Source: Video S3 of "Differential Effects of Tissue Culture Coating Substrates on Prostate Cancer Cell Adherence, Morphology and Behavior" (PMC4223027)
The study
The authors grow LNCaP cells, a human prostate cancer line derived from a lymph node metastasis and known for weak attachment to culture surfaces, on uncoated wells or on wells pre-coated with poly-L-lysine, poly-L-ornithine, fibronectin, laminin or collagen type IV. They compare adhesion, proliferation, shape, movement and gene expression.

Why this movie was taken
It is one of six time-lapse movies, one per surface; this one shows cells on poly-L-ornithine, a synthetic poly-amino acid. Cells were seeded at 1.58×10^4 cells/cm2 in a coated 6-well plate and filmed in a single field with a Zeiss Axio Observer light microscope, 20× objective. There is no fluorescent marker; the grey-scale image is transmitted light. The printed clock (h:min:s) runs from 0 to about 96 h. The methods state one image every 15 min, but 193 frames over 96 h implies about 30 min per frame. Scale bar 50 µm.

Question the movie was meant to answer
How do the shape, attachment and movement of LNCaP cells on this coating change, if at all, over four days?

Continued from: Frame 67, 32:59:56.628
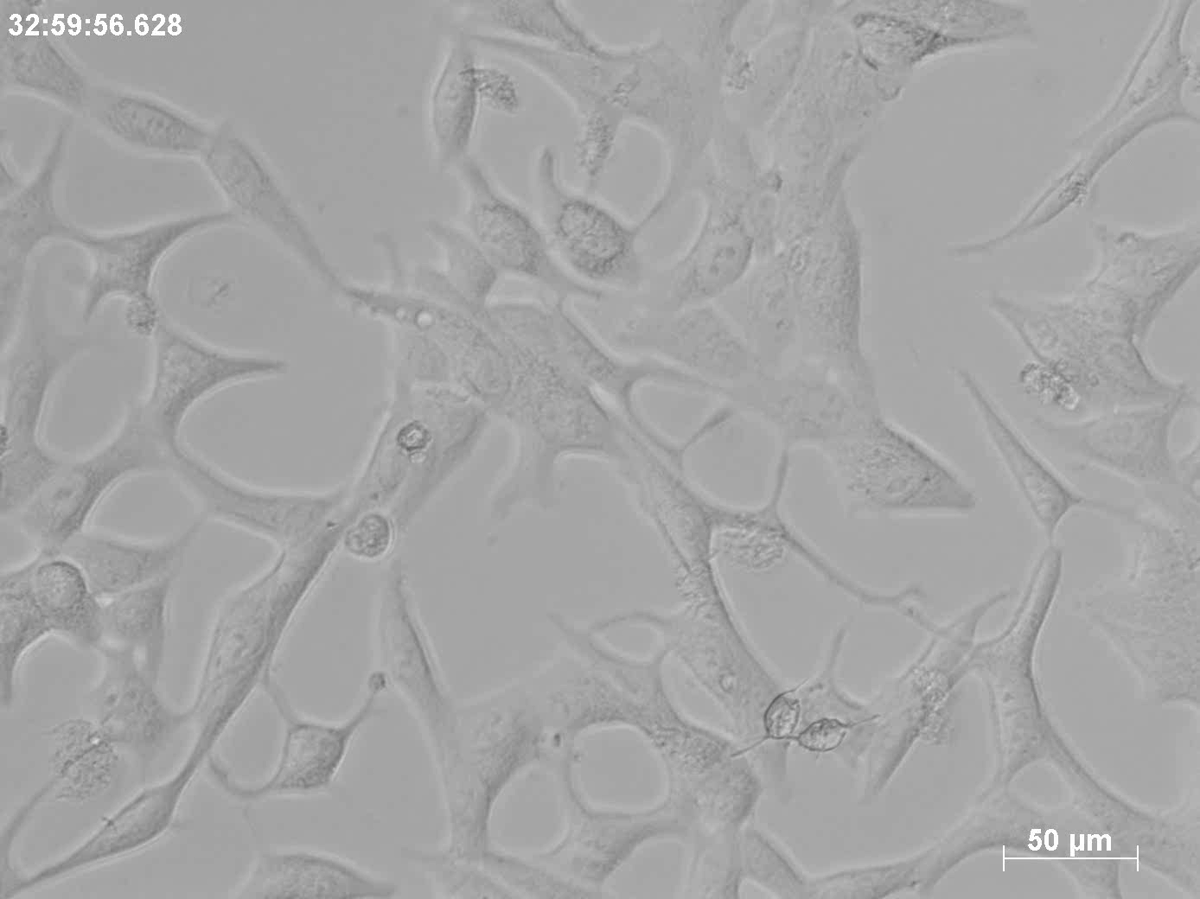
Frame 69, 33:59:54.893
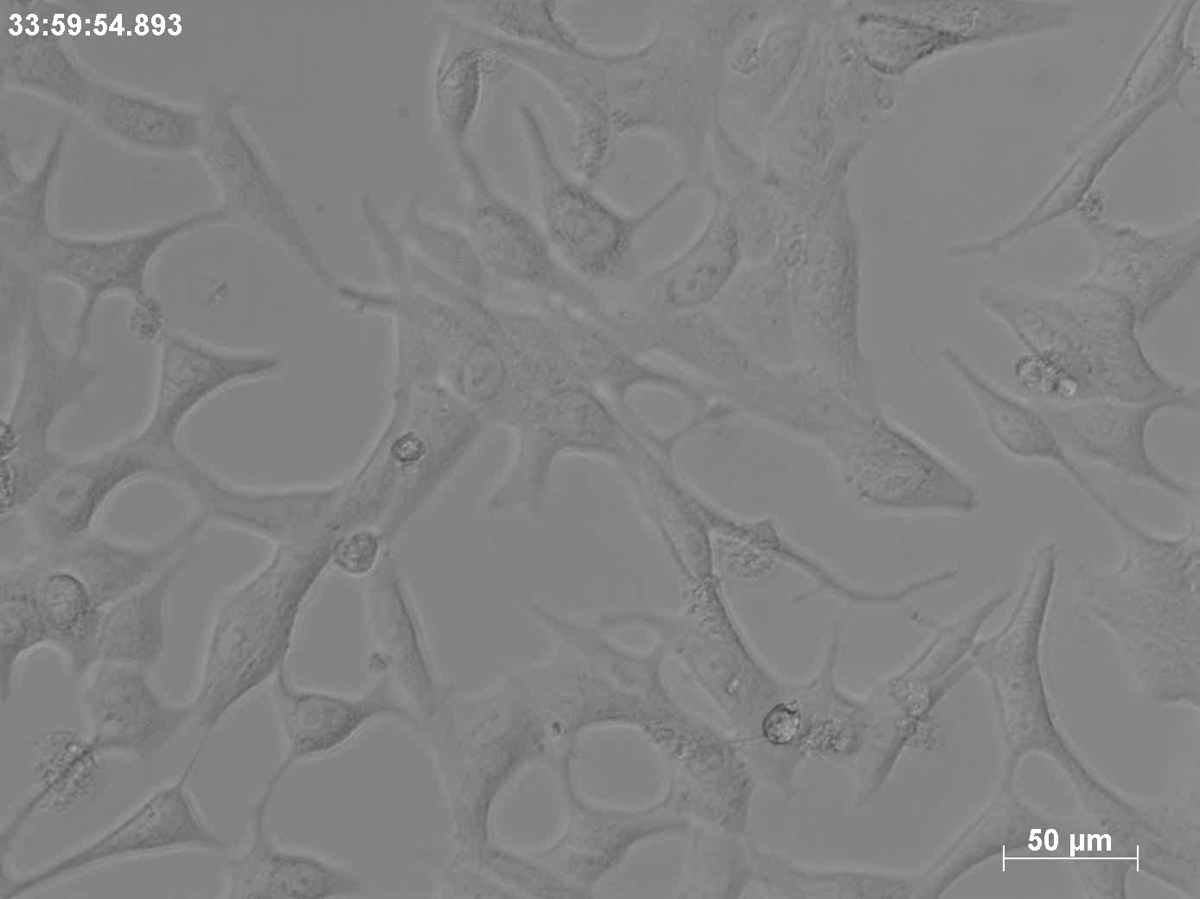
The LNCaP cells are exchanging anchors faster than they are building lasting links, and pulling and outgrowth run side by side. The left strand, which looked continuous, proves to be held by a weak joint: its upper cell broadens while the cell below draws away, leaving only a thin thread between them by 34:00. Contraction on both sides of one junction is the likely cause. The small cell beside it gives up its curved lower-left process but keeps the thin thread it already had to a cell below; it puts its lower-right process out again by 33:30, loses it by 34:00, then flattens and reaches the spindle on its right.

At the lower right, a spindle lets go of the column's tip by 33:30 but keeps its link to the right-hand cells, and the tip stays put, so it is probably substrate-anchored. The branched process no longer touches the junction by 33:30, so that contact was brief, yet its tip gains about 15 µm over the hour toward the column.

In the central group, the granular daughter pushes two processes roughly 15–20 µm into free space, consistent with actin-driven extension soon after division.

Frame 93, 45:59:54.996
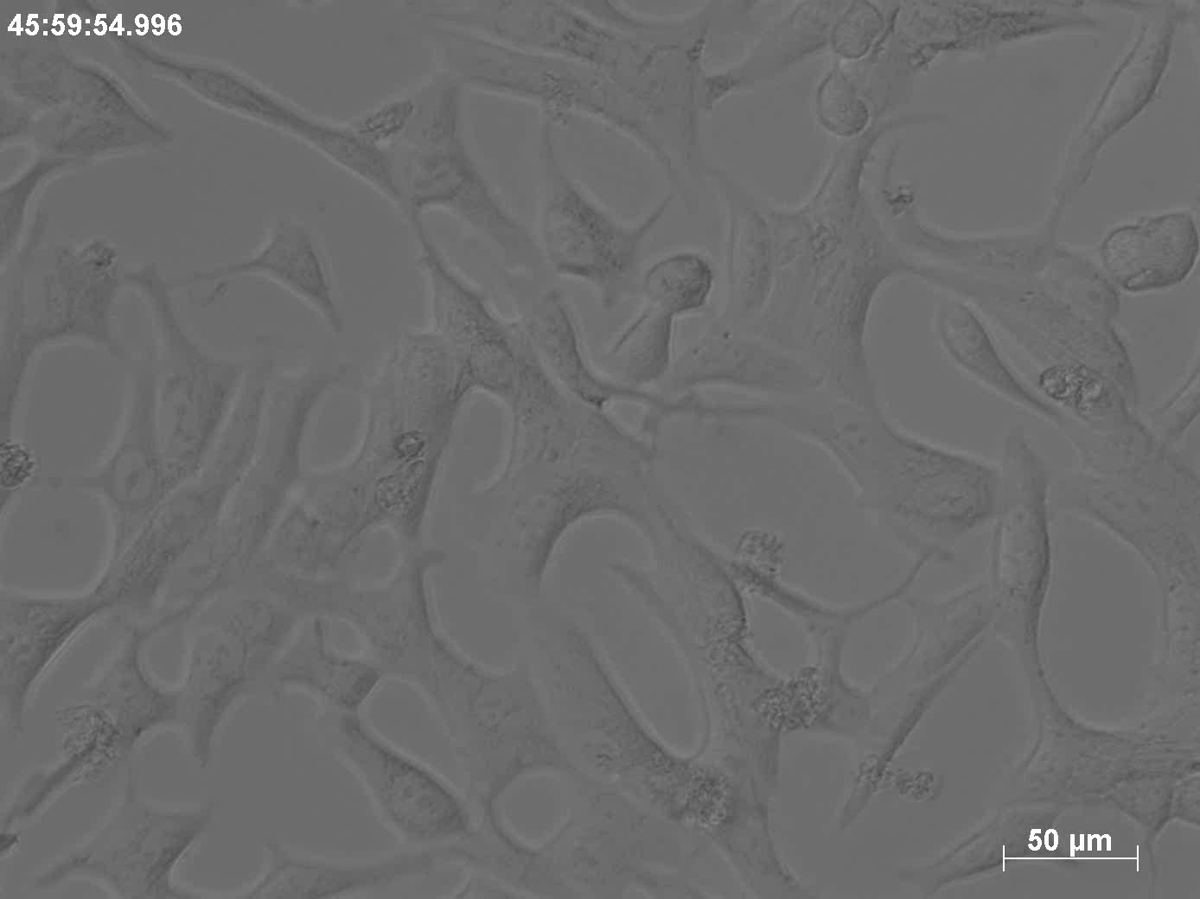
The LNCaP cells are now gaining more contact than they lose, so my previous emphasis on anchor exchange holds over minutes to hours but not over this half day. The left cluster and neighbouring strand merge by way of a division: the bridging cell lets go of the strand and is a sphere by 36:30, two touching daughters at 37:00 and tapered cells at 37:30, and by 46:00 elongated cells lie side by side around a few small gaps. Division and spreading together fill the space, though cover of the whole field rises only modestly. On the right, a spindle extends its upper end by about 40 µm and meets the broad central spindle.

At upper left, a spindle spanning its neighbours shortens at 41:30, is a lone sphere at 42:00 and two joined daughters at 42:30. One respreads along neighbouring cells; the other becomes a small triangular cell that stays linked to them until at least 44:30 and is almost free at 46:00, so this does not show spreading without a neighbour. Paired round cells at the top and an indented sphere at right suggest division continues at 46:00.

The compact round body on the strand breaks into granules by about 39:00, consistent with apoptosis, and its remains stay attached to living cells.

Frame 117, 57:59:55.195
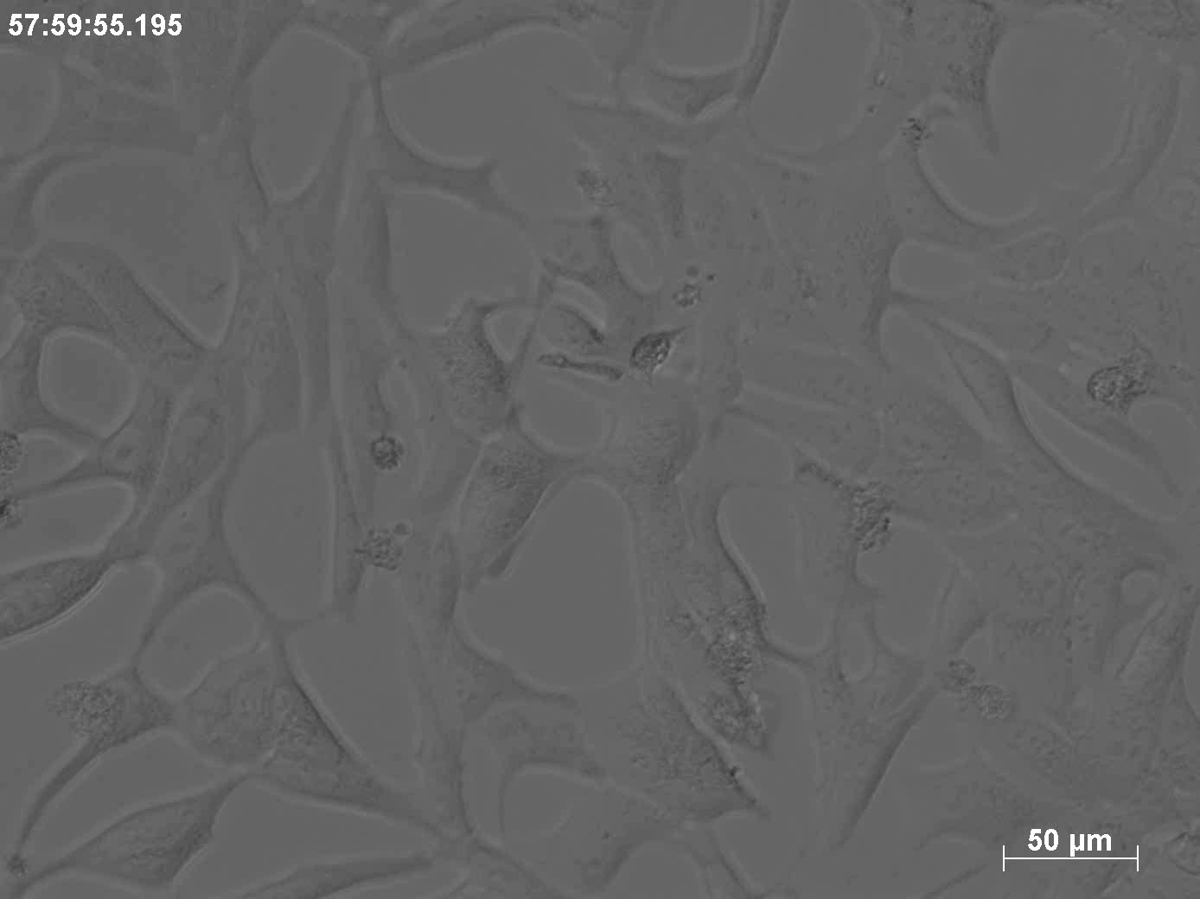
The LNCaP cells are close to a continuous layer on the right, while division, contraction and death still open the layer in the centre, so the net gain of contact I described is now regional. On the right, the broad central spindle rounds by 48:00, is two cells by 49:00 and flat by 50:00; a smaller cell below it rounds at 47:30, divides by 48:30, and its daughters have spread over the open space there by 51:00. Mitosis thus turns one anchored cell into two that together cover more surface.

In the centre the opposite follows. The old slot between cells shrinks, but a flat cell beside it rounds at 52:30 and divides at 53:00, and a gap opens in and above the ground it gives up. Its daughters flatten by 54:00, yet the gap persists and reaches roughly 65 µm across, so mitotic detachment probably helped start it and actomyosin tension in the rim holds it open. In the last half hour the cell on its left edge draws in a broad lamella to a pointed process; contraction and early rounding look alike at this stage.

Just above, granular fragments appear at a junction by 54:00 and become shrunken, dark remnants by 56:00, probably a dying cell. That loss may have weakened neighbouring links, but the larger gap was already forming.

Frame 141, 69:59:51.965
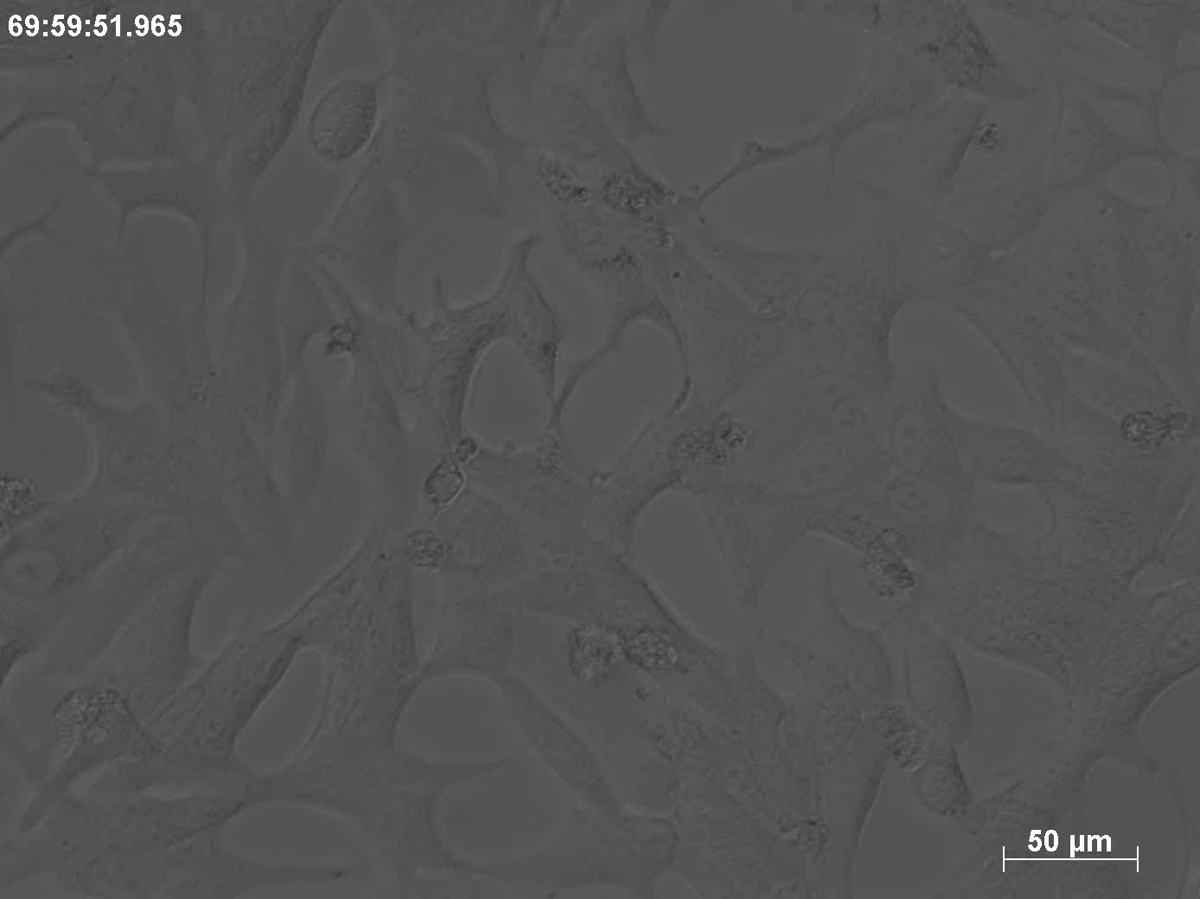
The LNCaP cells are repairing openings while contraction and death make new ones, so the central gap I described was temporary. It stays wide until 62:00, and the cells on its rim divide meanwhile: the left-edge cell that had drawn in is a sphere by 58:30 and two tapered daughters by 59:30; another is a sphere about 30 µm across at 60:00 and two cells by 61:00. A third is round at 61:30–62:00 and flat by 62:30, with its daughters, if any, unresolved. The gap then shrinks to about 35 µm by 64:00 and is covered by flat cells by 66:00, probably because actin-driven lamellae, including those of respreading daughters, advanced from its edges.

At left, one cell rounds at 63:30, is two daughters at 64:00 and flat at 64:30; a neighbour rounds at 65:00 and divides by 66:00.

Cells also break into blebs in the upper centre at 61:00 and beside the repaired area at 66:30, consistent with apoptosis. Next to the first, spaces merge into an opening roughly 90 µm across, crossed at 70:00 by a thin branched process. Granular debris moves tens of micrometres, probably carried by living cells, so local loss does not prevent the survivors from re-covering the surface.

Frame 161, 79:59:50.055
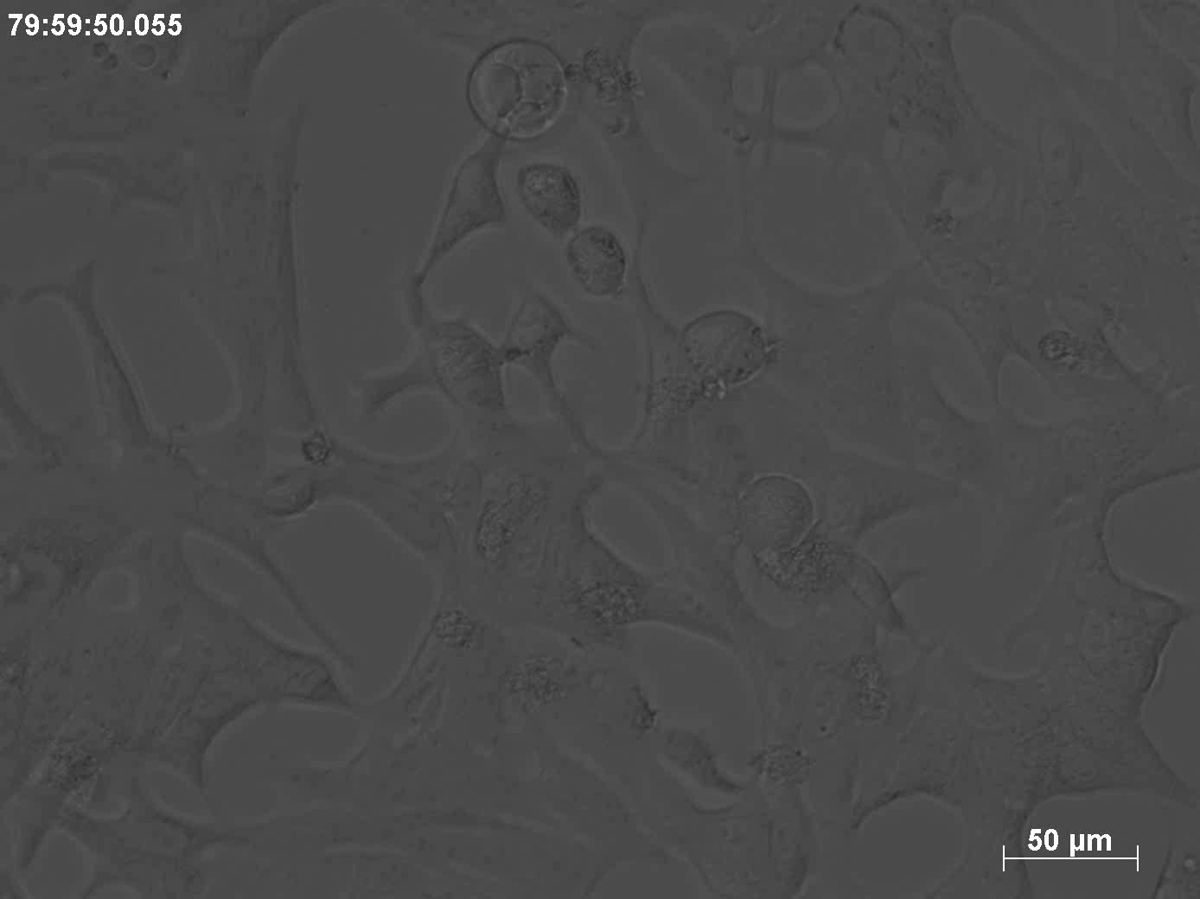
The LNCaP layer opens a long tear at upper left, while repair elsewhere keeps pace: cells cover about as much of the field at 80:00 as at 70:00. At upper left, cells that had formed a sheet draw into narrow bodies joined by taut strands between 71:30 and 75:00, probably because actomyosin tension exceeds adhesion. A probably dying cell then removes the last bridge: flat across the gap at 77:00, it is frothy with vacuoles at 78:00 and a sphere on a single thread at 78:30, and two gaps join into an opening roughly 170 µm long with smooth concave edges. The sphere enlarges from about 27 to 36 µm while its many vacuoles give way to a few large ones, suggesting vacuole fusion and osmotic swelling, though its fate is not yet visible.

Beside the opening, another cell pulls in its processes by 71:30 and rounds by 73:30, then is stretched between anchors by 75:00 with no daughters visible. In other cells, partial loss of adhesion can drive interphase rounding (PMC10165398), so a sphere alone is not proof of mitosis. Elsewhere daughters are clear: a sphere in the upper-left gap at 70:30 is two cells at 71:00, and one beside the tear at 79:30 is two at 80:00.

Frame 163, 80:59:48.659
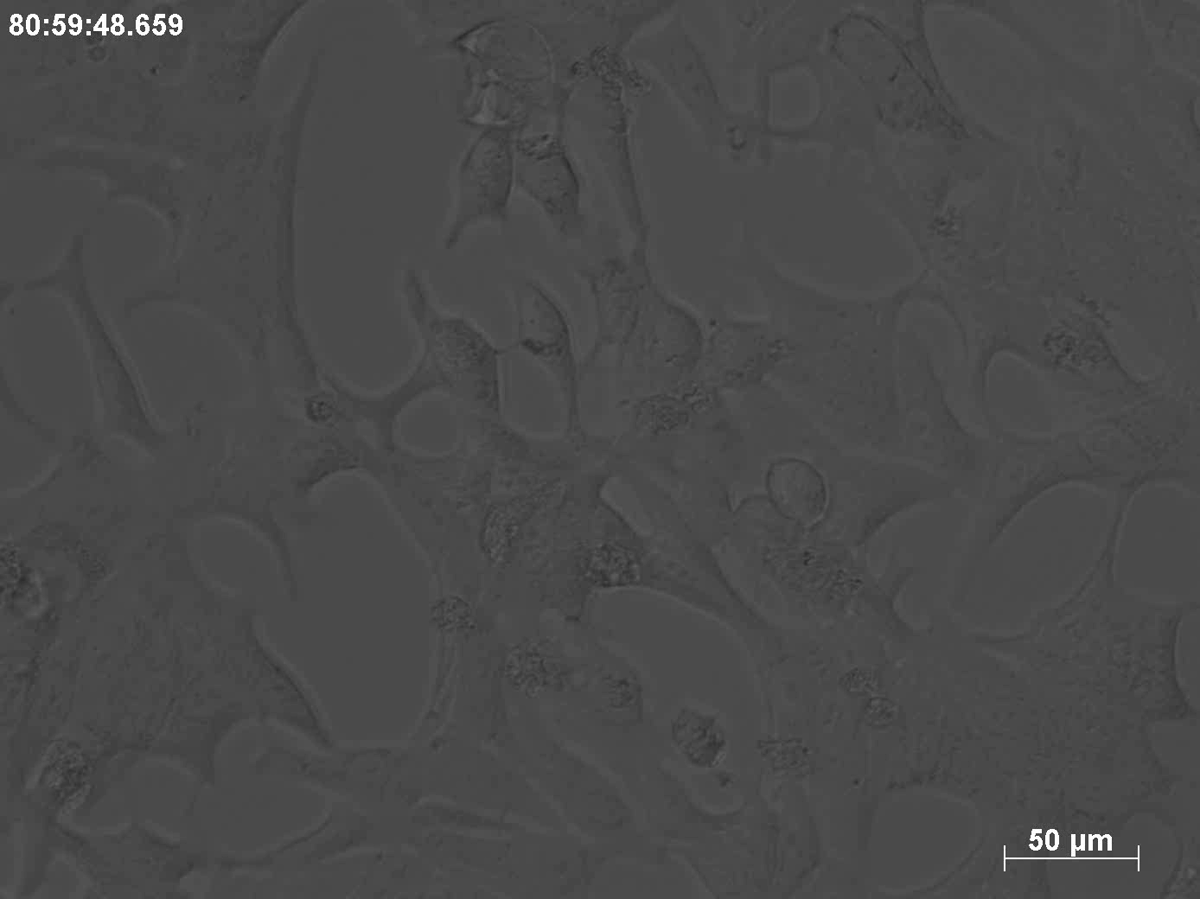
The LNCaP layer is still trading tears for bridges, but its rounded cells recover quickly. The two new daughters beside the tear are tapered or flat by 80:30 and better joined to neighbours by 81:00. A granular sphere to their right, still round at 80:30, is replaced by flat cell body within half an hour, so it may have divided, though respreading beside a neighbour is possible.

The vacuolated sphere stays swollen until 80:30, then loses its round outline and becomes an angular, folded body. Rupture after osmotic swelling seems likely, but abrupt flattening cannot be excluded.

Below it, a spindle's long tail parts by 80:30, leaving stubs on both sides and joining two gaps, as expected if tension breaks a thin anchor. Nearby, a process bridges the opening's lower end, enclosing a small hole. In the lower left, another gap lengthens from about 75 to 100 µm, so tearing still outpaces repair there.

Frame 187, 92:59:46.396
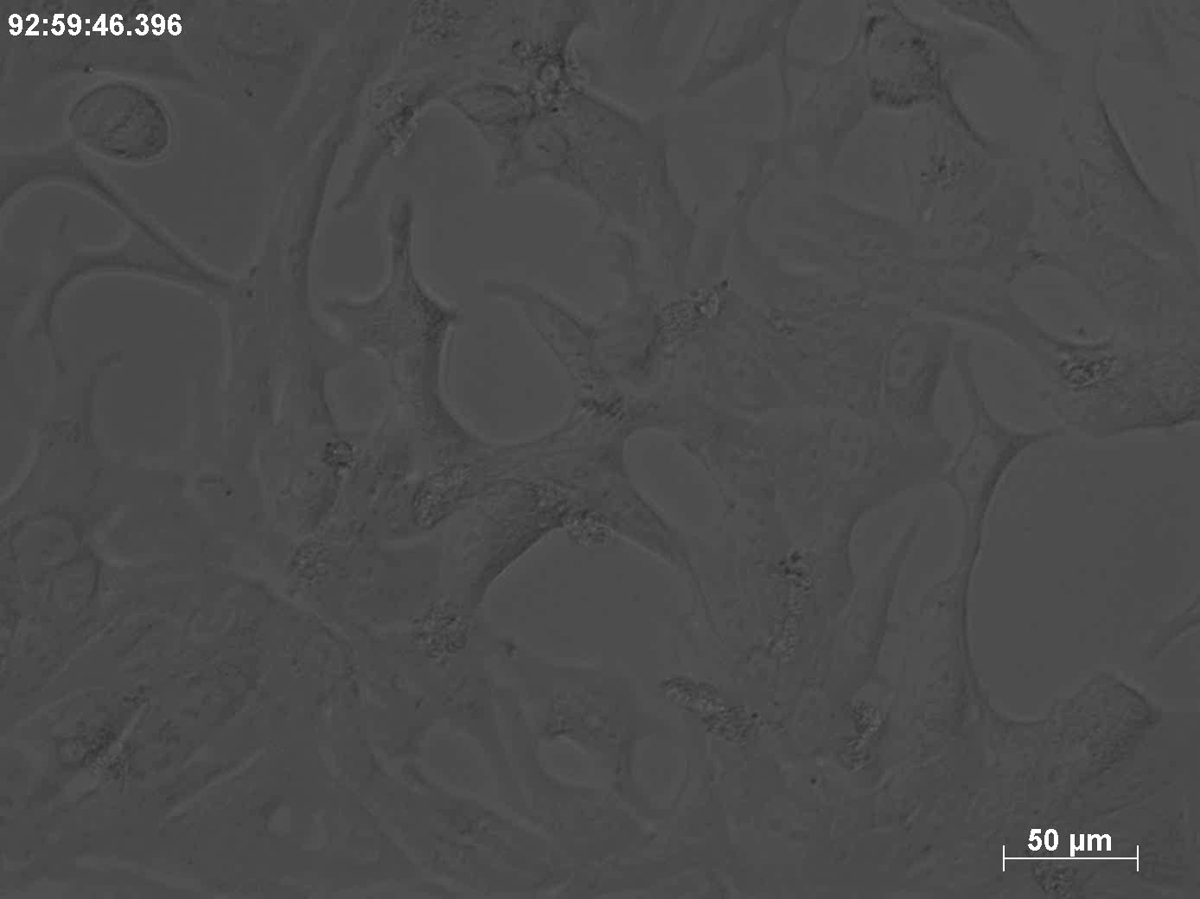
The LNCaP layer is repairing some openings while contraction makes others, so tearing has moved rather than won. In the lower left, my statement that tearing outpaced repair lasted only hours: that gap narrows by 83:00 and is largely covered by flat cells by 85:00, probably through lamellar advance. A sphere at its lower edge at 83:00 has flattened by 83:30. In the large upper-left opening, one cell broadens and extends processes, leaving smaller spaces.

At right, an opening widens after 85:00 as cells withdraw, exceeding 80 × 100 µm by 93:00, and the left-hand sheet becomes taut strands. The central gap instead keeps a smooth arched rim, as if cortical tension and anchors were near balance.

The folded body from the swollen cell gives way to granular debris by 86:00, favouring death over respreading. Division goes on beside it: left of the tear, cells round at 82:30 and 84:00 and each is two bodies half an hour later, and at upper right a sphere at 90:30 is two tapered cells at 91:00, spread by 92:00. A round cell at upper left at 93:00 may be mitotic too, but its shape alone cannot establish it.

